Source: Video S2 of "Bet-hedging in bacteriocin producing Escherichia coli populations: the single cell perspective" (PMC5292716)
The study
The authors use time-lapse microscopy to follow single cells of E. coli MG1655 strains carrying the operon for one of three colicins (A, E2 or E7), toxins that kill related bacteria, and examine colicin expression, cell length and doubling time.

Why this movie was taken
It is the colicin A strain without added inducer. Cells carry pBR322-ColA (colicin A operon) and pUA66-ColA, a low-copy reporter plasmid with the colicin A promoter driving gfpmut2. Green fluorescence reports colicin A promoter activity, used as a proxy for colicin expression; the grey image is phase contrast, in which cells look dark. Cells were pre-cultured in M9 glucose medium and placed on an M9 agar pad with ampicillin and kanamycin under a coverslip at 37 °C, where they grow as a monolayer. Single panel, 100x oil lens. Images were recorded every 10 min; some file frames appear to be repeats. No clock or scale bar is known.

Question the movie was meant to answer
How is colicin A reporter fluorescence distributed among cells and over time as the population grows, and how do the cells look and divide?

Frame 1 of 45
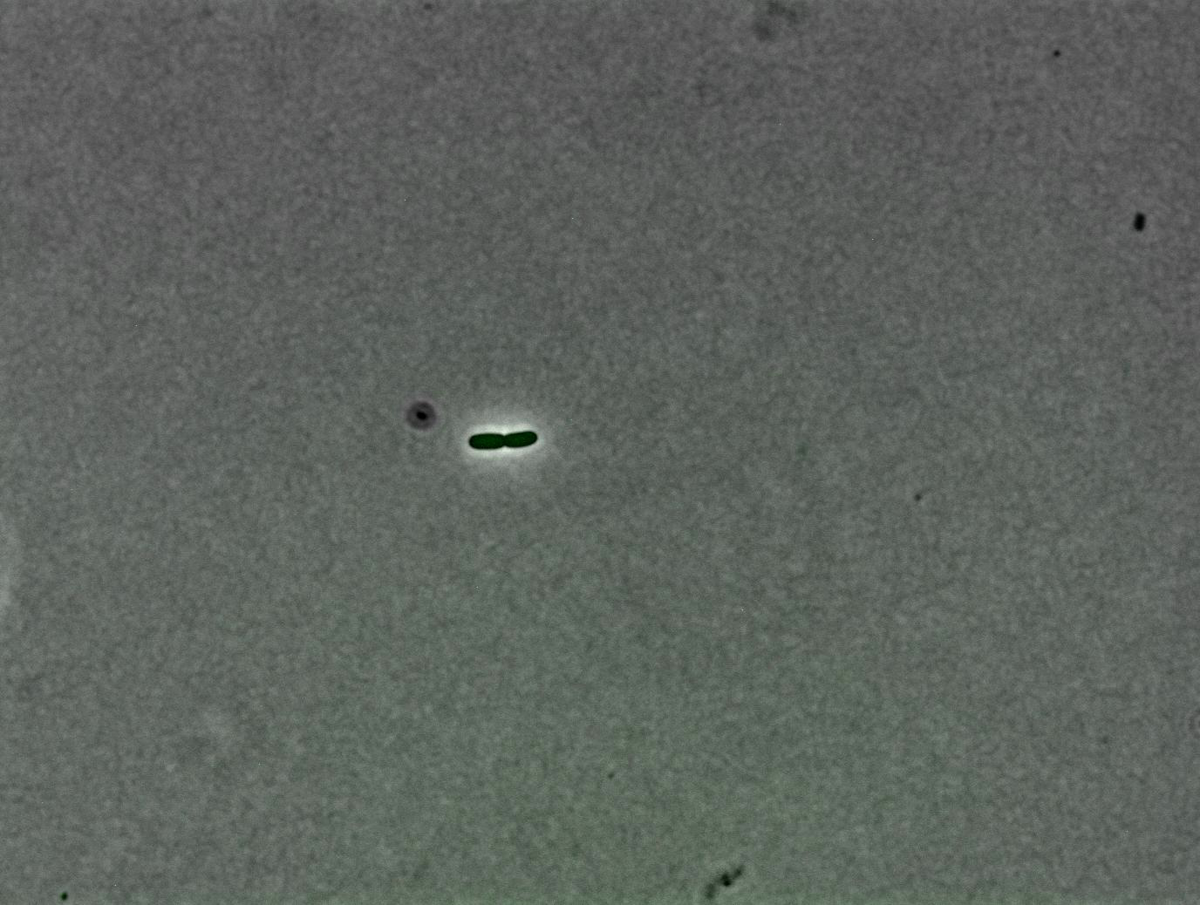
The founder of this population is one *E. coli* rod finishing division: a sharp constriction at midcell splits it into two nearly equal halves, slightly angled to each other, so septation is nearly done or the daughters have just separated. It is therefore in the division cycle, but one frame cannot show how fast it is growing after the move from M9 glucose culture to the pad.

The cell carries the colicin A operon on multicopy pBR322. Colicin A is a pore-former that depolarises the inner membrane of susceptible relatives; an immunity protein protects the producer, and a lysis protein helps release the toxin, often at the cost of the producer's life. From other work, LexA holds colicin promoters tightly shut until DNA damage activates RecA and LexA cleaves itself. Without inducer only occasional cells are expected to fire: in another strain about 0.6% of cells expressed a colicin A promoter-GFP fusion intensely (PMC2994835).

The low-copy reporter makes GFPmut2 from the same promoter. GFPmut2 is stable and mostly lost by dilution through growth, so brightness records recent promoter history rather than toxin release.

Both halves show weak, similar signal that nevertheless stands above the surrounding agar. It could be GFP carried over from the pre-culture, low promoter activity or autofluorescence. The experiment asks whether descendants of this cell stay uniformly quiet or diverge, and whether expressing cells lengthen, slow or stop dividing.

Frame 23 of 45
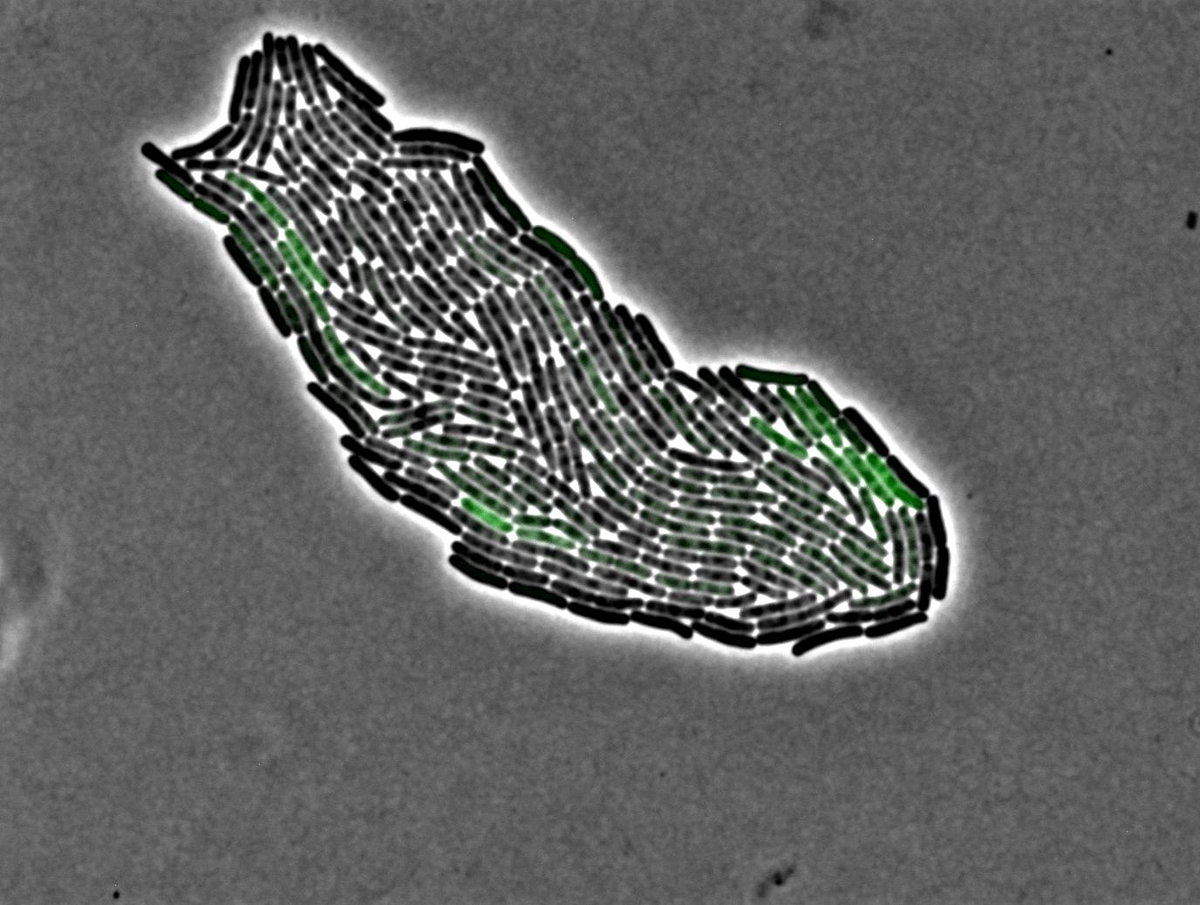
The founder has grown into a monolayer of roughly 250 cells, covering about 250 times its starting area, or eight doublings. Growth began slowly, the area rising only about 40% over the first 30 min, and then settled to a doubling roughly every 23 min at 10 min per frame. The cells probably needed to adapt to the pad, and the operon plasmid with its mostly repressed promoter imposes no obvious block afterwards. The daughters slid side by side, then elongation pushed their descendants into aligned patches that buckle within the plane, with no clear lysed ghosts.

Colicin A promoter activity diverged early. One of the first two daughters carried about one and a half times the GFP of its sister, and the average then fell about threefold while the colony area tripled, as dilution of inherited GFP predicts. One rod brightened at about the twelve-cell stage, and a moderately bright group followed. Now a cluster at the margin and a few strings stand out moderately from a dim majority.

Because sisters usually stay adjacent, the clusters probably reflect inherited GFPmut2 or a shared promoter state. The margin cluster brightens despite growth, so it likely has renewed transcription, possibly after transient LexA loss following spontaneous DNA damage. Most bright cells are near normal length, arguing against a strong, prolonged SOS division block. Fluctuating plasmid or repressor levels could also contribute.

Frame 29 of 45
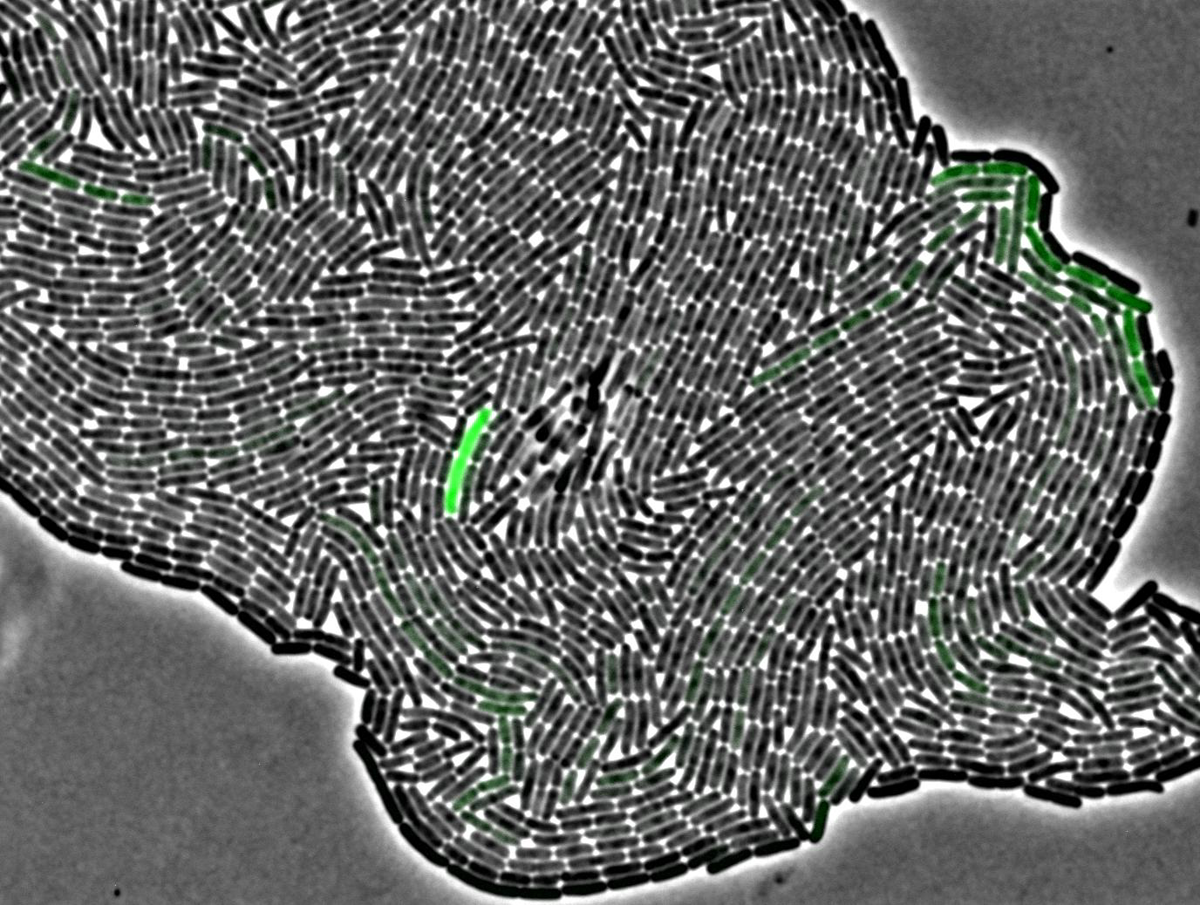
Two expression fates now separate. The bright lineage at the colony margin peaked around frames 24–26, then kept dividing into strings of dimmer descendants and lost more than half its peak signal by frame 29. The interior rod stayed bright in the same frames, so display scaling alone cannot explain the fade. A promoter pulse followed by dilution of stable GFPmut2 fits, although the fade is somewhat faster than the roughly one doubling of string length would predict.

The interior rod was faintly bright and only slightly longer than its neighbours at frame 24. It lengthened by about a third as its GFP climbed to very bright by frame 26, then grew only about 5% more by frame 29, and it has no bright offspring. It is now about two and a half times its neighbours' length, partly because they have shortened. So marked elongation is no longer absent from every expresser. Strong SOS induction probably let SulA block FtsZ. In the companion control with a colicin E2 reporter but no colicin plasmid, a bright rod also stayed undivided and lengthened almost threefold, so colicin is not needed for this. That rod kept growing; the slowing here could mean deeper damage or a colicin/lysis-protein burden. Retained GFP means it has not visibly lysed.

The surrounding dim cells are about a quarter shorter than at frame 24, perhaps as nutrients fall. Near the bright rod, dark, misaligned cells suggest that growth pressure is buckling the monolayer into a second layer, rather than lysis.

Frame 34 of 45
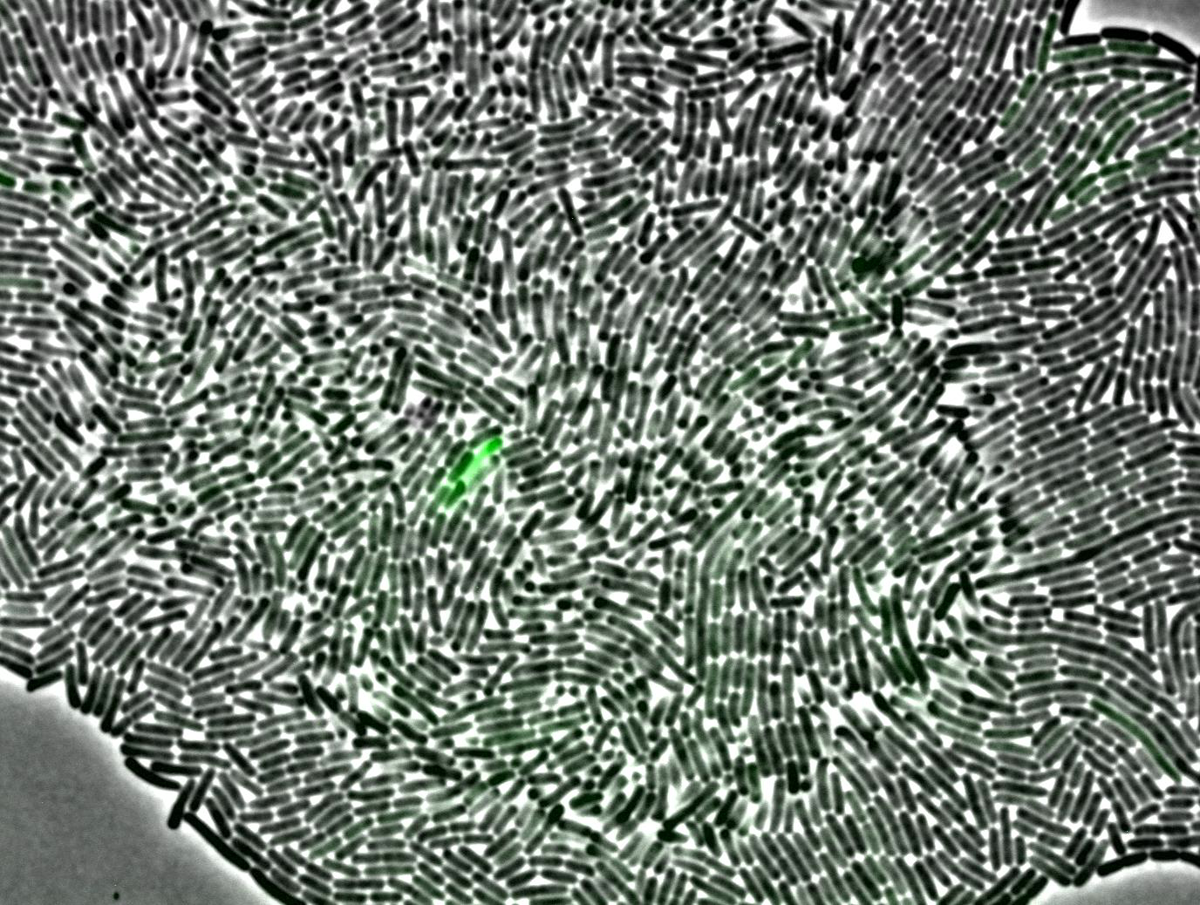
The colony is going from a monolayer to a multilayer. The small misaligned patch beside the bright rod has spread across most of the interior, which supports the earlier buckling interpretation over lysis; in another *E. coli* strain a second layer likewise starts at the colony centre and expands outward (PMC3498271). Growing cells that cannot push outward fast enough probably build up compression until some are squeezed off the agar plane. The disordered zone expands much faster than the margin advances, and probably too fast for division of its first cells alone, so neighbours must also be recruited. Many rods now look like short dots, probably because they are tilted, so apparent length is no longer a safe guide to division.

The strong expresser was still one continuous rod at frame 30; from frame 31 dark rods lie across it. Its GFP trace keeps about the same length and place, giving no sign of further elongation, division or emptying, but its outline is no longer seen directly. The patchy signal probably comes from overlapping cells, not lost protein. The margin lineage keeps spreading and dimming, as dilution predicts.

A diffuse GFP haze appears abruptly in the last frame of this interval, over cells and cell-free agar together, although cells rise somewhat more. Overlapping layers, background or display scaling could explain it without colony-wide induction.

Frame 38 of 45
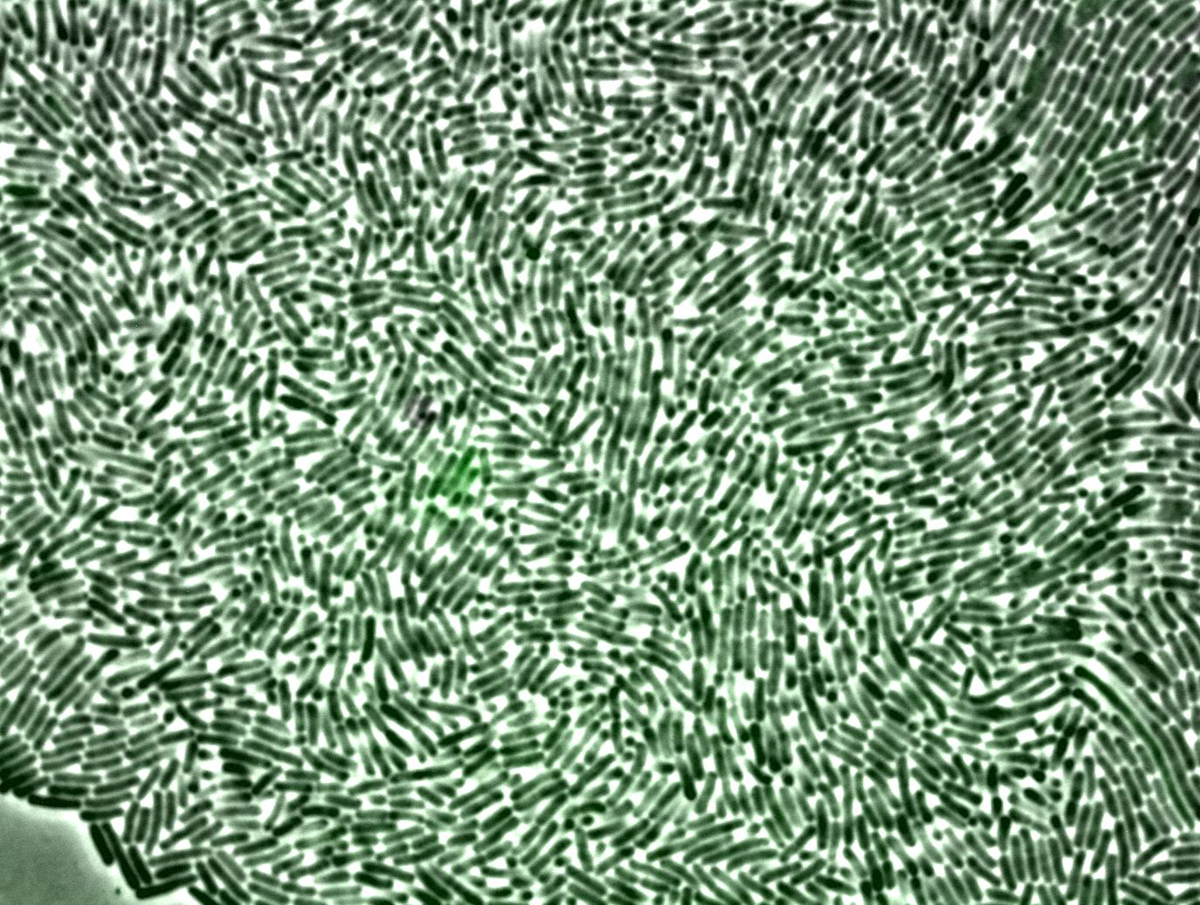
The colony is finishing its move into a multilayer: the disordered zone now reaches almost everywhere, leaving ordered single-layer patches mainly toward the right side. The margin keeps advancing over open agar, so growth and crowding continue.

The strong expresser has lost its outline. Its GFP fades over several frames from a patchy rod to a diffuse glow in the same place, with neighbouring rods visible across it. Burial beneath new layers, out of focus, is the likelier cause. Lysis would probably empty the cell of GFP abruptly, although release between frames into tightly packed surroundings cannot be excluded. Its survival and arrest can therefore no longer be followed.

The signal has risen across all cells, but the remaining cell-free agar has risen by almost the same amount. The small excess of cells over agar is no larger than when the haze began, both at the margin and in the interior. The rise is therefore mostly added background or a changed display range, not colony-wide colicin A promoter firing; any real increase in the cells is too small to detect here. The old margin lineage now barely stands out from this haze.

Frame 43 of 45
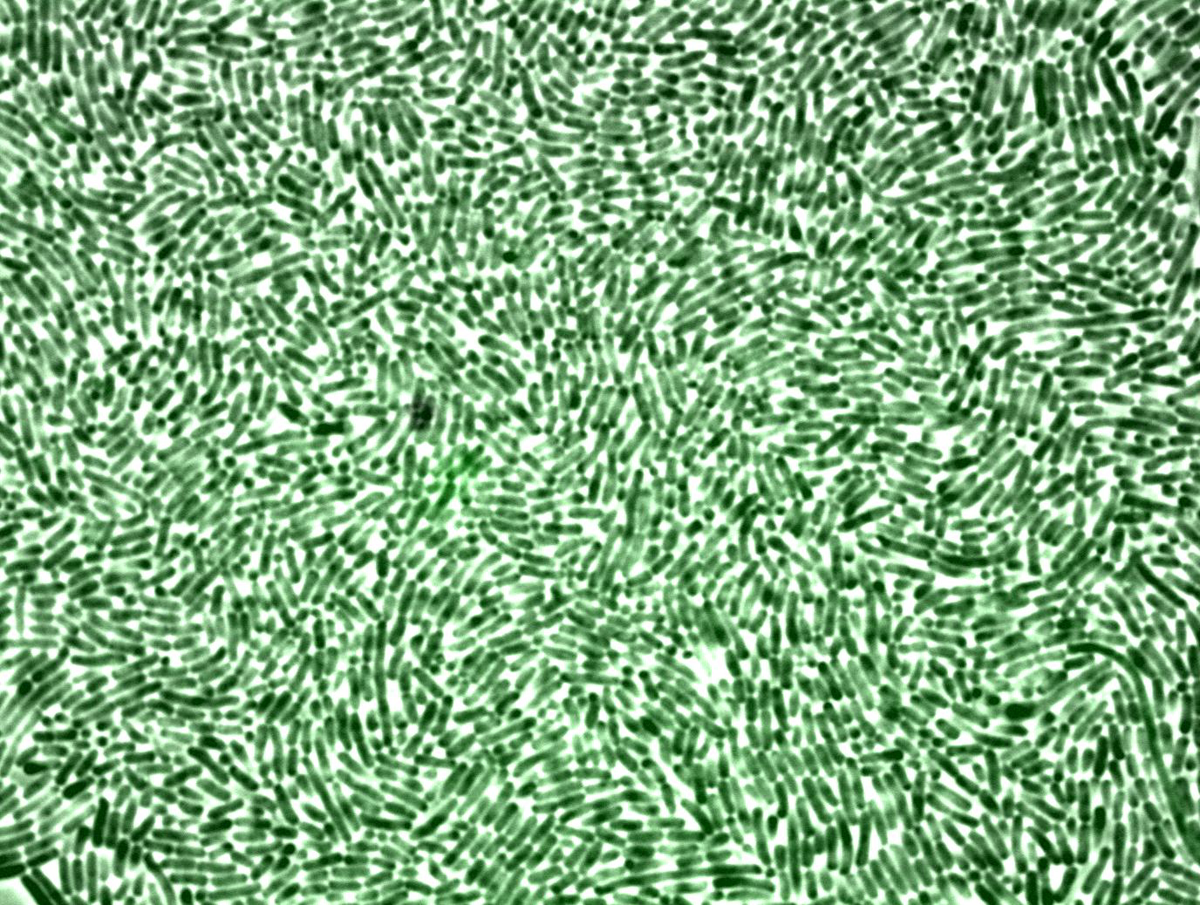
The crowded colony keeps growing: its margin has advanced almost to the lower-left corner, and the last ordered patches along the right are breaking up as rods tilt or stack. Many rods look shorter, from tilt, slower growth with continued division, or both. A small cell-free gap opened within the lower interior around frame 40, where rods probably shifted apart or out of the plane.

The strong expresser's GFP lingers as a patchy glow in the same place. Such persistence favours the earlier burial interpretation, because GFP released by lysis would probably disperse, though trapped protein remains possible. It suggests little movement or dilution there, but cannot show whether the cell is alive.

The colony-wide signal rises for one frame, drops back for three, then jumps in the final step. While open agar can still be compared, up to frame 42, it follows the cells up and down, and the cells' excess over it does not grow. Background or display changes therefore explain these swings better than promoter firing, and no starvation-linked expression is detectable above them.

Near the right edge, a long, curved, apparently filamentous cell, at least three to four times the length of its neighbours, shows no standout GFP, so elongation need not accompany strong colicin A promoter activity. No clear lysed ghosts appear.

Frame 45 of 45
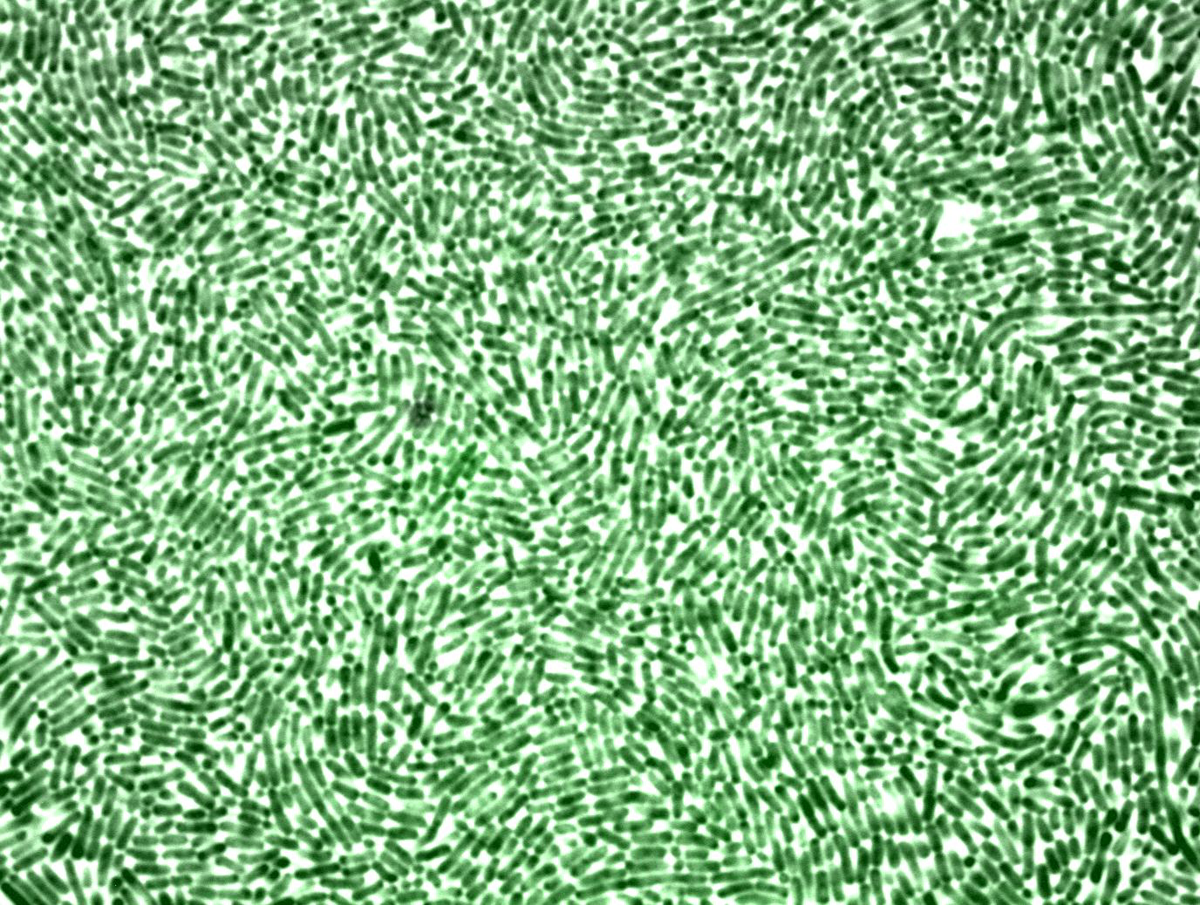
The colony has filled the last open agar in the lower-left corner, so growth continues, and crowding still tilts and reshuffles rods rather than restoring ordered patches. A small space among the rods in the upper right has widened into a clear cell-free gap, while the older gap in the lower interior is partly closing. Cells at the new gap were probably pulled apart or squeezed out of the plane. Lysis is possible, but no ghost or GFP release marks it.

The strong expresser's faint GFP glow stays in place, still fitting a buried cell with stable, undiluted GFPmut2, though its viability is unknown. The curved filament near the right edge persists without standout GFP.

Colony-wide signal falls and then recovers, in cells and gaps together. Stable GFPmut2 could not disappear and return that quickly. The haze is also strongest toward the lower centre of the field, as it was over bare agar in the first frame. Both facts point to illumination, background or display scaling, so the haze gives no evidence of starvation-linked induction.

Overall, without inducer, strong colicin A promoter activity stayed confined to rare cells or lineages: one pulse faded as its lineage divided, while another accompanied elongation and apparent arrest. The majority stayed dim and kept multiplying.

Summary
Colicin A kills relatives by forming membrane pores, and making it can cost the producer its life. From other work, LexA represses its promoter until DNA damage triggers the SOS response; in another strain, losing RecA cut strong colicin A expressers about tenfold (PMC2994835). No two frames are identical, so times assume 10 min per frame. One dividing founder (frame 1, 0 min) grew slowly at first, then doubled about every 23 min, through roughly eight doublings into a mostly dim monolayer of about 250 cells by frame 23 (220 min). By frame 29 (280 min), a lineage at the colony margin had brightened and was fading as it divided, probably by dilution after a promoter pulse. An interior rod lit up from frame 24, reached about two and a half neighbour lengths and produced no visible daughters. By frame 34 (330 min), rods across the interior were tilting or stacking, probably from growth pressure. By frames 43–45 (420–440 min), crowded cells filled the field and the strong expresser had become a faint glow, probably buried. Its fate is unknown, and no clear lysis was seen.

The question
The movie answers this partly. Strong reporter signal is rare and uneven: frames 23–29 show most cells dim, related-looking strings moderately bright, and one rod very bright. The margin lineage brightens and then fades while dividing (frames 23–34). The bright rod is elongated and apparently arrested (frames 24–30, before cells cover it), whereas most moderately bright cells keep near-normal length. Dim cells divide throughout and later look shorter, partly because they tilt. The late haze (frames 34–45) cannot be read as induction: cell-free agar rises with the cells, their excess over it does not grow, and its spatial gradient resembles that over bare agar at the start. A single colony, stacking and unstable display scaling prevent firm fractions, single-cell doubling times or a verdict on lysis.

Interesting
Expression level may set fate: the moderately bright lineage divided, while the brightest rod elongated and stalled. In the companion control with a colicin E2 reporter but no colicin plasmid, a bright rod also stayed undivided and lengthened almost threefold. Strong SOS can therefore probably block division without colicin; what colicin might add is the later stall in growth. Confidence is low, with one such cell in each movie. Test by tracking many lineages in microfluidic channels with colicin A and *sulA* reporters, plus strains lacking SulA, the lysis protein or an inducible LexA.

A long, curved, apparently filamentous cell near the right edge lacks standout GFP (frames 43–45). Division can perhaps fail without colicin promoter firing, or the reporter plasmid was lost. Confidence is moderate for the low signal and for a single continuous cell. Test with membrane dye and a constitutive marker on the reporter plasmid.

Layering was first evident near the arrested rod (frame 29), then spread (frame 34). A non-growing cell might concentrate stress, but this site is near the founder's position, where pressure should peak anyway. The companion movies disagree: layering began beside the bright filament in the no-colicin control, but away from the brightest cells in the colicin E7 strain. Confidence in causation is low. Test with 3D imaging of many colonies, with and without arrested cells.

